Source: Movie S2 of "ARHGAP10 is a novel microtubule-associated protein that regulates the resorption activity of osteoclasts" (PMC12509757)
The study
The authors ask what ARHGAP10, a GTPase-activating protein for CDC42 and RHOA, does in osteoclasts, the giant multinucleated cells that resorb bone. They knock out Arhgap10 by CRISPR/Cas9 in mouse RAW264.7 osteoclast precursors, differentiate these with RANKL, and examine the actin ring, the adhesion structure osteoclasts use for resorption.

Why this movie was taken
It is the knockout half of a pair; Movie S1 shows a wild-type control. The osteoclast here comes from Arhgap10 KO clone #24 and expresses LifeAct-mCherry, which labels filamentous actin (shown in grey, brighter means more signal). The cells were grown on plastic dishes and imaged live at 37 °C with a 20× air objective. Single panel; one image every 2 min, about 120 images; the printed clock is hour:min and runs from 00:00 to 03:58. Scale bar 20 µm. The file is repeated or padded to 720 frames, so many consecutive frames may be identical.

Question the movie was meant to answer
How does the F-actin of the actin ring behave over time in an osteoclast lacking ARHGAP10, in position, shape and intensity?

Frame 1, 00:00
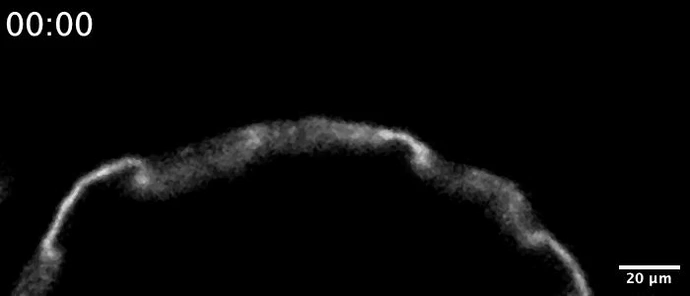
The giant osteoclast builds its actin ring from podosomes, adhesions in which an Arp2/3-branched actin core is surrounded by integrins and linked to its neighbours by a mesh of actin filaments. On bone, these units pack into the sealing zone that encloses the acid and proteases of resorption; on plastic, as here, they form a comparable belt near the cell edge but seal no pit. In other work, each podosome turns over within minutes, so the belt persists only while assembly balances loss. CDC42 promotes branched actin assembly and RHOA promotes contractility. ARHGAP10 speeds GTP hydrolysis on both, so its loss probably leaves them more active, and the movie tests how that affects the ring's position, shape and strength.

At the start, this knockout cell already has a continuous but uneven ring. LifeAct-mCherry shows narrow, bright stretches about 3 µm wide, where F-actin is densely packed, alternating with dimmer bands about 10 µm wide, where it is dispersed. The arc's curvature places the cell body on its concave side. Narrow and broad stretches meet at bright, inward-hooked junctions, perhaps where podosome organisation changes abruptly. Individual podosomes are not resolved, and one frame cannot show which stretches are stable or moving.

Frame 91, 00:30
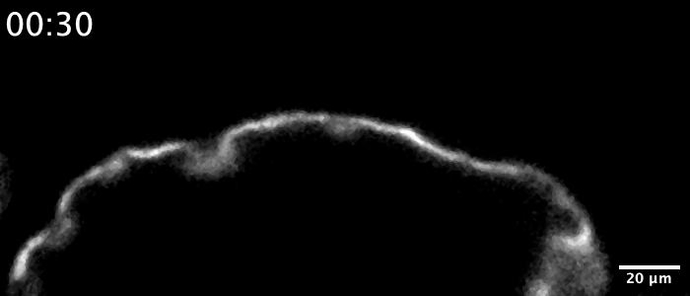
The knockout osteoclast keeps its actin ring by repeatedly rebuilding it: narrow and broad stretches are passing states of the same belt, and the loosened state seems to move along it. The clearest case begins right of the crest at 00:12, lies at the crest by 00:14, left of it by 00:16, at the left shoulder by 00:18 and in the lower left limb by 00:20, about 15 µm/min, with narrow belt re-formed behind. Podosome disassembly and reassembly therefore probably pass from one stretch to the next, and the hooked junctions are moving boundaries between the two states, although at one image every 2 minutes separate, staggered bouts could look similar.

Any one stretch stays loose only briefly. The right shoulder loosens at 00:00–00:02, 00:10 and 00:18–00:20 and closes again each time within about 4 minutes, so loosening returns there roughly every 8–10 minutes.

The crest barely advances, while the right flank moves outward by roughly 10 µm and then loosens into a wide patch by 00:30. Overactive CDC42 and RHOA might drive alternating assembly and contraction, but without the wild-type comparison this cannot be attributed to ARHGAP10 loss.

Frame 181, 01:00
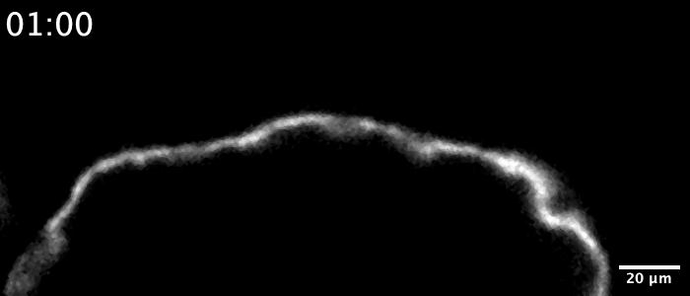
The knockout osteoclast can shift its belt inward without pulling in its margin, and does so twice on the right flank. At 00:32–00:36 a dense band stands 10–25 µm inside the faintly labelled lower border, and it is back near the border by 00:40. The flank then disperses at 00:46–00:48, and by 00:50 dense F-actin lies about 20 µm further in, while faint LifeAct-mCherry still fills the space out to the old border. The cell edge therefore probably stayed attached, its actin reduced to a sparse mesh or scattered podosomes. The lower flank is back near the border by 00:54–01:00; the shoulder lags, leaving a brightly packed notch.

Actin in the podosome belt of RAW264.7 osteoclasts shows no consistent directional flow (PMC5550915), so the belt probably relocates by assembling new podosomes on one side and losing old ones on the other. Dense actin can thus reform on the inner as well as the outer side, while the margin keeps the ground it gained earlier.

On the left, a loosened zone beside the crest at 00:52 appears at the left shoulder by 00:54 and in the lower limb by 00:56, again moving away from the crest, which stays nearly fixed. Local RHOA-driven contraction might favour the inward phase, but neither GTPase is measured here.

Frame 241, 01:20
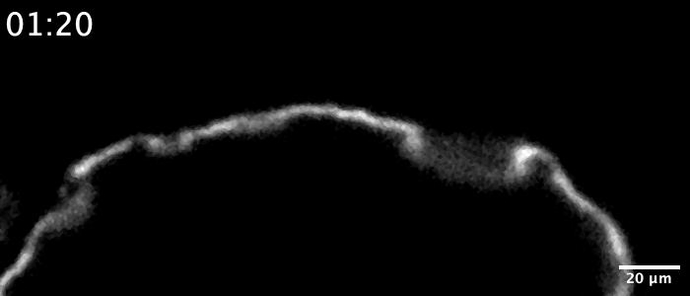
The knockout osteoclast's loosened state now appears to spread both ways along the belt, as if podosome disassembly in one segment triggers it in the next. At 01:06 a dispersed band about 60 µm long opens between the crest and the right shoulder, where the belt had been narrow at 01:04. By 01:08 it has become two zones with narrow belt between them. One spans the crest, then lies on the left shoulder at 01:10 and farther down at 01:12; the other sits on the right shoulder at 01:08 and the lower right flank at 01:10–01:12. Both move away from the starting stretch at roughly 10–25 µm/min. A later zone left of the crest (01:16) likewise reaches the left shoulder by 01:18 and the limb by 01:20–01:22. This favours lateral travel, though at this sampling separate, staggered bouts could look similar.

The belt just left of the crest is narrow at 01:14, dispersed at 01:16 and largely condensed by 01:18–01:20. Recovery within about 4 minutes fits rapid reassembly of podosomes and their connecting actin. The right shoulder is loose again at 01:20.

Beneath these swings, the lower right flank has gradually advanced about 6 µm, so this side of the cell is probably still spreading. The GTPases' role remains untested here.

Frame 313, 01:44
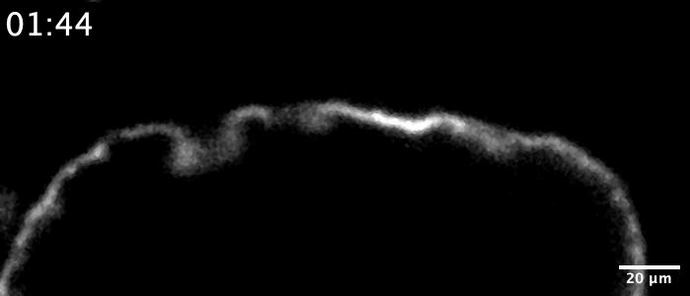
The knockout osteoclast's belt reforms most strongly where a loosened segment has just closed. At three such sites, LifeAct-mCherry is brightest soon after recondensation: the shoulder at 01:24, the right flank at 01:34–01:36 and the belt right of the crest at 01:44. The flank signal has faded by 01:40, so this looks like a brief overshoot in F-actin, probably because new podosomes crowd in before older ones are lost, or because each holds more actin.

The stretch from crest to right flank goes from largely narrow (01:26) to dispersed over roughly 95 µm (01:28), is partly closed with inward hooks at 01:30, and is narrow again by 01:32. Loosening of that length within 2 minutes is faster than the travel seen so far, so long stretches may loosen nearly together, perhaps through a shared signal or tension, before the zone moves on more slowly. Its left part passes the crest by 01:30 and reaches the left shoulder by 01:34. Another zone, right of the crest at 01:40, drifts toward the right shoulder by 01:44 at about 10 µm/min.

At 01:32 the flank belt again sits well inside a faintly labelled border, and by 01:36 it has returned there, supporting a retained margin. The right shoulder ends about 5–6 µm farther out, consistent with continued spreading, while the crest holds. Neither observation identifies CDC42 or RHOA as the cause.

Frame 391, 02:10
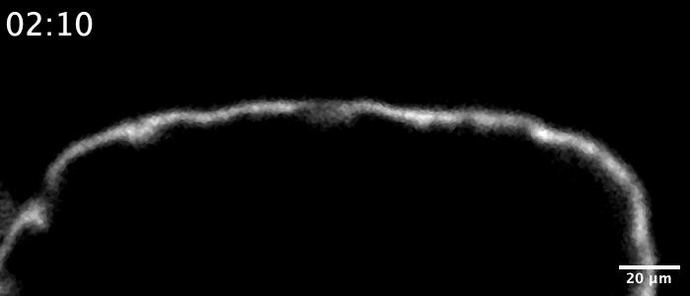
The knockout osteoclast moves its right-flank belt inward and back in about 20 minutes, using dispersal as the intermediate step. At 01:52 F-actin there is spread over roughly 20 µm or more. By 01:54 a dense belt stands about 20 µm inside a still-labelled border; after a second dispersal at 01:56–01:58 it lies about 10 µm inside at 02:00, and by 02:10 it is back at the border. During the return, separate arcs appear along the outer edge at 02:04 while the inner belt disperses. This supports new podosomes assembling at several outer sites and linking up as inner ones are lost, rather than a belt sliding outward.

Meanwhile two loosened zones leave the crest toward the left limb. The first is at the crest at 01:54, on the left shoulder by 01:56 and in the lower limb by 01:58. The second spans the crest by 01:58 and lies left of it at 02:00, at the shoulder at 02:02 and in the lower limb at 02:04, so the two are about 6 minutes apart and move at roughly 20–25 µm/min. From 02:04 to 02:08 loosening climbs back from the lower limb toward the crest, so the direction probably reverses. In both directions a dense, inward-hooked piece of belt tends to mark the trailing end, probably the last inner podosomes to be lost. The belt is nearly continuous again by 02:10, so the turnover is reversible.

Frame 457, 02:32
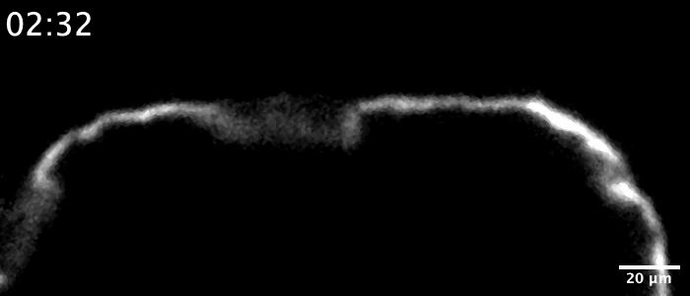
The knockout osteoclast dismantles its longest stretch of belt so far, then rebuilds it within 2–4 minutes. Between 02:18 and 02:22 a dense arm extends down the right flank until a complete belt stands 10–15 µm inside a weakly labelled margin. By 02:24 F-actin is dispersed over roughly 120 µm from crest to flank. By 02:26 a narrow belt already runs through this stretch, with dispersed F-actin still outside it on the shoulder, and by 02:28 it lies close to the border and is intensely bright. LifeAct-mCherry summed over this side of the ring is then about 30% higher than in the compact belt at 02:14, so the overshoot probably reflects more F-actin, not just tighter packing. Podosome components freed by disassembly may feed it.

At 02:20 a closed ring about 12 µm across appears within the loosened lower flank; it is gone by 02:22, and by 02:24 a hooked belt lies nearby. Osteoclast podosome rings are known to develop into belts (PMC5550915), but the images do not show whether this one did.

On the left, loosening first climbs from the lower limb toward the crest (02:12–02:16). Zones then leave the crest at 02:18 and 02:26 and reach the lower limb by 02:24 and 02:32, about 20 µm/min. The shoulder belt ends 3–4 µm farther out than at 02:10. The crest loosens again by 02:32 without clear advance.

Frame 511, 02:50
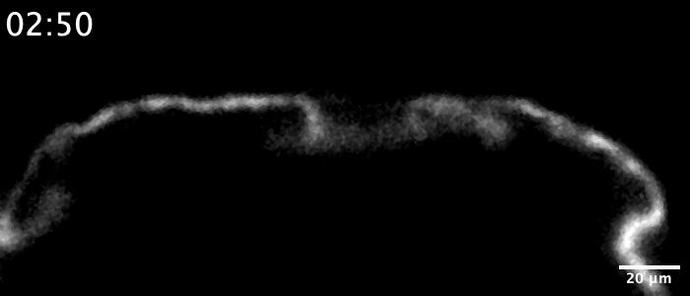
The knockout osteoclast sends waves of podosome loosening along its belt, the best evidence so far for lateral travel. Between 02:32 and 02:34 both ends of the crest gap shift about 25–40 µm left, and the zone reaches the left shoulder by 02:36 and the limb by 02:38, about 14 µm/min. Further zones leave the crest after 02:38 and 02:44; the latter is left of it at 02:46, spreads over nearly 120 µm of the left side at 02:48, and remains only in the lower limb at 02:50. The belt recondenses behind each, so disassembly and reassembly probably pass between neighbouring podosomes without the podosomes themselves moving. At about 6 minutes apart, the passages leave each stretch little rest. Earlier zones on the left limb at times ran toward the crest, so direction is not fixed.

At 02:44 a thin new belt crosses the crest outside a patch of F-actin, which is gone by 02:46, showing that outer assembly can precede inner loss. The right flank repeats its inward phase, with its belt about 15 µm inside a labelled margin. By 02:50 the shoulder has returned to the border, leaving a bright hook lower down.

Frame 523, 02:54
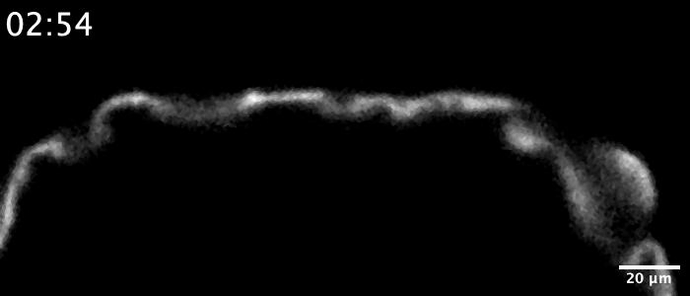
The knockout osteoclast now sends a loosening zone from the crest toward the right flank, opposite to the last wave, so direction can reverse in the same stretch of belt. The hooked trailing edge of the dispersed zone shifts about 40 µm by 02:52 and another 25 µm or so by 02:54, roughly 17 µm/min, with a narrow belt re-formed behind it. No podosome is likely to move that fast, so a turnover signal is probably being relayed.

The flank's very bright hook breaks at its bend within 2 minutes, so dense F-actin does not protect a segment from disassembly. By 02:54 the border arc has broadened and dimmed while a second band stands about 20 µm inside, with weak LifeAct-mCherry between them. Their coexistence favours inner assembly overlapping outer loss, rather than a belt pulled inward.

The left limb closes by 02:52, but the left shoulder has a new gap by 02:54, so recovery leaves the belt able to loosen again within minutes.

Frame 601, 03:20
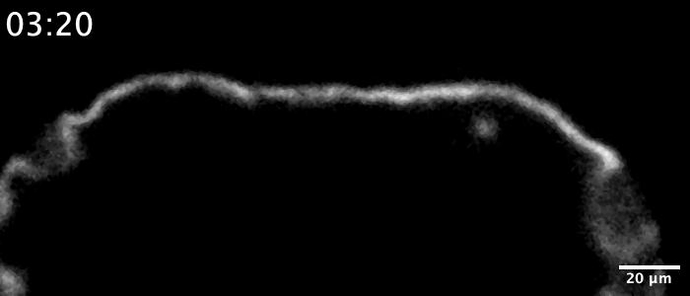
The knockout osteoclast now opens long loosened bands between the crest and the right flank, which split and leave in both directions. A band over the right shoulder at 03:04 reaches about 110 µm by 03:06. By 03:08 it has become one zone spanning the crest and another on the flank, with narrow belt between. The left zone is past the crest at 03:10 and along the left shoulder and limb by 03:12, about 20 µm/min, where a thin outer belt already lies outside its leftover F-actin. The sequence then repeats: a band at 03:14–03:16 grows beyond 120 µm, lies left of the crest at 03:18 and in the lower left limb by 03:20, while the right flank loosens in turn. The left shoulder is therefore loose when the right has closed because it is reached later. Recurrence at the right shoulder is near 10 minutes, suggesting that reassembled podosomes soon become able to disassemble again.

On the flank, the inner band disperses as separate outer arcs form by 02:58; these are replaced by an intense border belt by 03:02, again favouring assembly of new adhesions over sliding.

Left of the crest, faint F-actin appears outside the belt at 03:02, and a narrow belt occupies that position by 03:06, about 3–4 µm farther out than at 02:58. An isolated F-actin patch inside the shoulder at 03:20 is probably left over from the dispersed zone, since a larger, fainter patch is there at 03:18.

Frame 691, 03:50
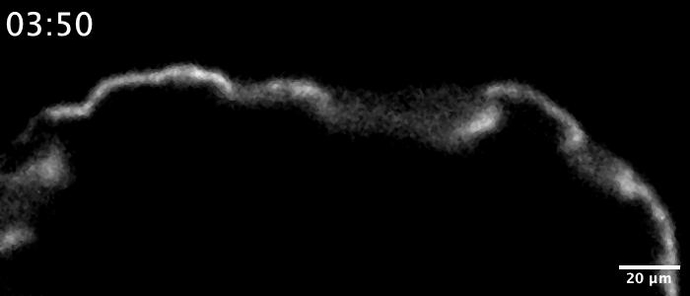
The knockout osteoclast sends one loosened zone after another past its crest toward the left limb, with the belt closing behind each. The band open across the crest and shoulder at 03:24 still sends zones both ways, to the left limb and the right flank by 03:28. From 03:36 the travel is leftward throughout. One zone is at the crest at 03:38, left of it at 03:40 and in the left limb by 03:42. The next starts over the right shoulder at 03:40, reaches the crest at 03:44 and the left shoulder and limb by 03:46–03:48, about 17 µm/min. A third follows from the flank (03:44–03:46) to just right of the crest by 03:50. Zones reach the crest at about 03:24, 03:30, 03:37 and 03:44, so each stretch loosens again every 6–8 minutes.

The trailing end of several zones carries a dense F-actin patch. At 03:40 and 03:46 such a patch lies up to about 15 µm inside a belt that has just reformed at the border, and it is gone 2 minutes later. New podosomes therefore probably assemble on the outer side before the last inner ones disappear, which would move the adhesion belt back to the margin without sliding.

Left of the crest, the belt ends 1–3 µm farther out, consistent with slow spreading.

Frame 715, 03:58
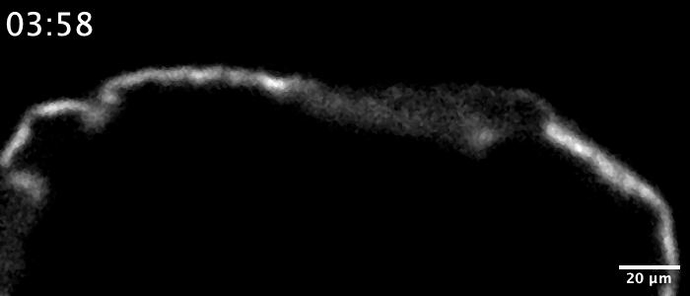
The knockout osteoclast ends the movie with two successive turnover waves travelling toward its left side, again pointing to a relayed, recurring process. The loosened zone right of the crest at 03:50 spans the crest at 03:52, is closing there at 03:54, and reaches the left shoulder at 03:56 and the lower limb at 03:58, about 20 µm/min. A second passes from lower flank (03:54) through shoulder (03:56) to right of the crest by 03:58, about 8 minutes behind, leaving bright belt on the flank.

At 03:54 a thin new outer belt overlies a dense inner arm, which is gone by 03:56, so outer assembly precedes inner loss. This inner F-actin sits at the trailing end of the loosened zone, as in the preceding passages, so it is probably the last remnant of the old adhesions rather than the start of the next loosening.

The margin shows no clear net advance here. An excitable actin signal, possibly involving CDC42, could drive this cycling, but its dependence on ARHGAP10 loss needs the wild-type comparison.

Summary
The osteoclast maintains its actin ring by continually replacing podosomes, the actin-cored adhesions that it packs into a peripheral belt. In this knockout cell, belt segments loosen into dispersed F-actin and recondense, usually within 2–4 minutes. The loosened zones seem to travel along the belt from early on (00:12–00:20), at roughly 10–25 µm/min. Many start between the crest and the right shoulder and leave in both directions (01:06–01:12, 03:04–03:12). On the left they mostly run from the crest toward the lower limb, with some reversals (02:04–02:08); during the last 20 minutes all run leftward. In the last hour they pass the crest about every 8 minutes. Podosome belts show no consistent actin flow (PMC5550915), so a turnover signal is probably relayed between neighbours.

On the right flank, the belt repeatedly reformed 10–20 µm inside a faintly labelled margin, then returned (00:50, 01:54, 02:22, 02:54). A dispersal about 120 µm long was rebuilt between 02:24 and 02:28. The cycling grew stronger: the brightest F-actin lay more than 8 µm inside the margin along 12% of the belt in the first two hours and 25% in the last two.

Beneath this cycling, the cell spread. First and last frames show the belt roughly 30 µm farther out on the right flank, 20–25 µm left of the crest, and 10 µm at its centre.

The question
Without ARHGAP10, this ring can still reassemble but is unstable in all three respects. Its position moves outward overall (00:00 versus 03:58), with inward excursions on the flank (02:54). Its shape alternates between narrow belt, wide dispersed bands and hooks (01:20, 02:32, 03:58). Its F-actin signal falls in dispersed zones and peaks after many recondensations (02:28–02:32), without an obvious lasting trend.

The wild-type cell in Movie S1 also spreads, by more than 30 µm at its crest, and its belt flickers and loosens locally. However, its loosened stretches are short and show no consistent travel, and its brightest F-actin lies more than 8 µm inside the margin along only 2–3% of the belt, against 19% here over the whole movie. Outward advance is therefore not specific to the knockout, whereas long travelling dispersals and inward belts distinguish this cell from that control. One cell of each kind cannot establish that ARHGAP10 loss is the cause, and neither CDC42 nor RHOA is measured. Silencing another RhoGAP, Myo9b, raised Rho activity in osteoclasts and replaced peripheral belts with internal rings and patches (PMC3900720), so excess RHOA is plausible. More cells and clones, and rescue, are needed. Only part of one ring is visible, on plastic, so resorption remains untested.

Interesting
1. Turnover waves recur and can reverse direction. Podosomes may form an excitable system in which disassembly triggers neighbours after a recovery period; in dendritic cells, podosome clusters oscillate over minutes in coordinated waves (PMC10202956). I am fairly confident of lateral travel in the last hour, and of the 8-minute recurrence there, less so earlier because images are 2 minutes apart. Imaging every 5–10 seconds with CDC42 and RHOA activity sensors, then briefly inhibiting each, would test this.

2. Recondensed belt often overshoots in brightness, most strongly after the 02:24 dispersal, when the right side's total signal rose about 30% above its level before dispersal. Freed actin and adhesion components may feed rebuilding. The overshoot is fairly secure; its cause is a guess. Superresolution imaging with vinculin and a membrane label could separate podosome number, actin per podosome and cell thickness; photoactivated actin could trace reuse.

3. The flank belt moves inward while labelled margin remains, and new outer belt forms while dense inner F-actin still marks the trailing end of a wave (02:44, 03:40, 03:54). Adhesion placement may thus be partly uncoupled from the cell edge. Dispersal is unlikely to be needed for spreading, because the control spreads without long dispersals. Membrane labelling, interference reflection microscopy and local podosome disruption would test the uncoupling.

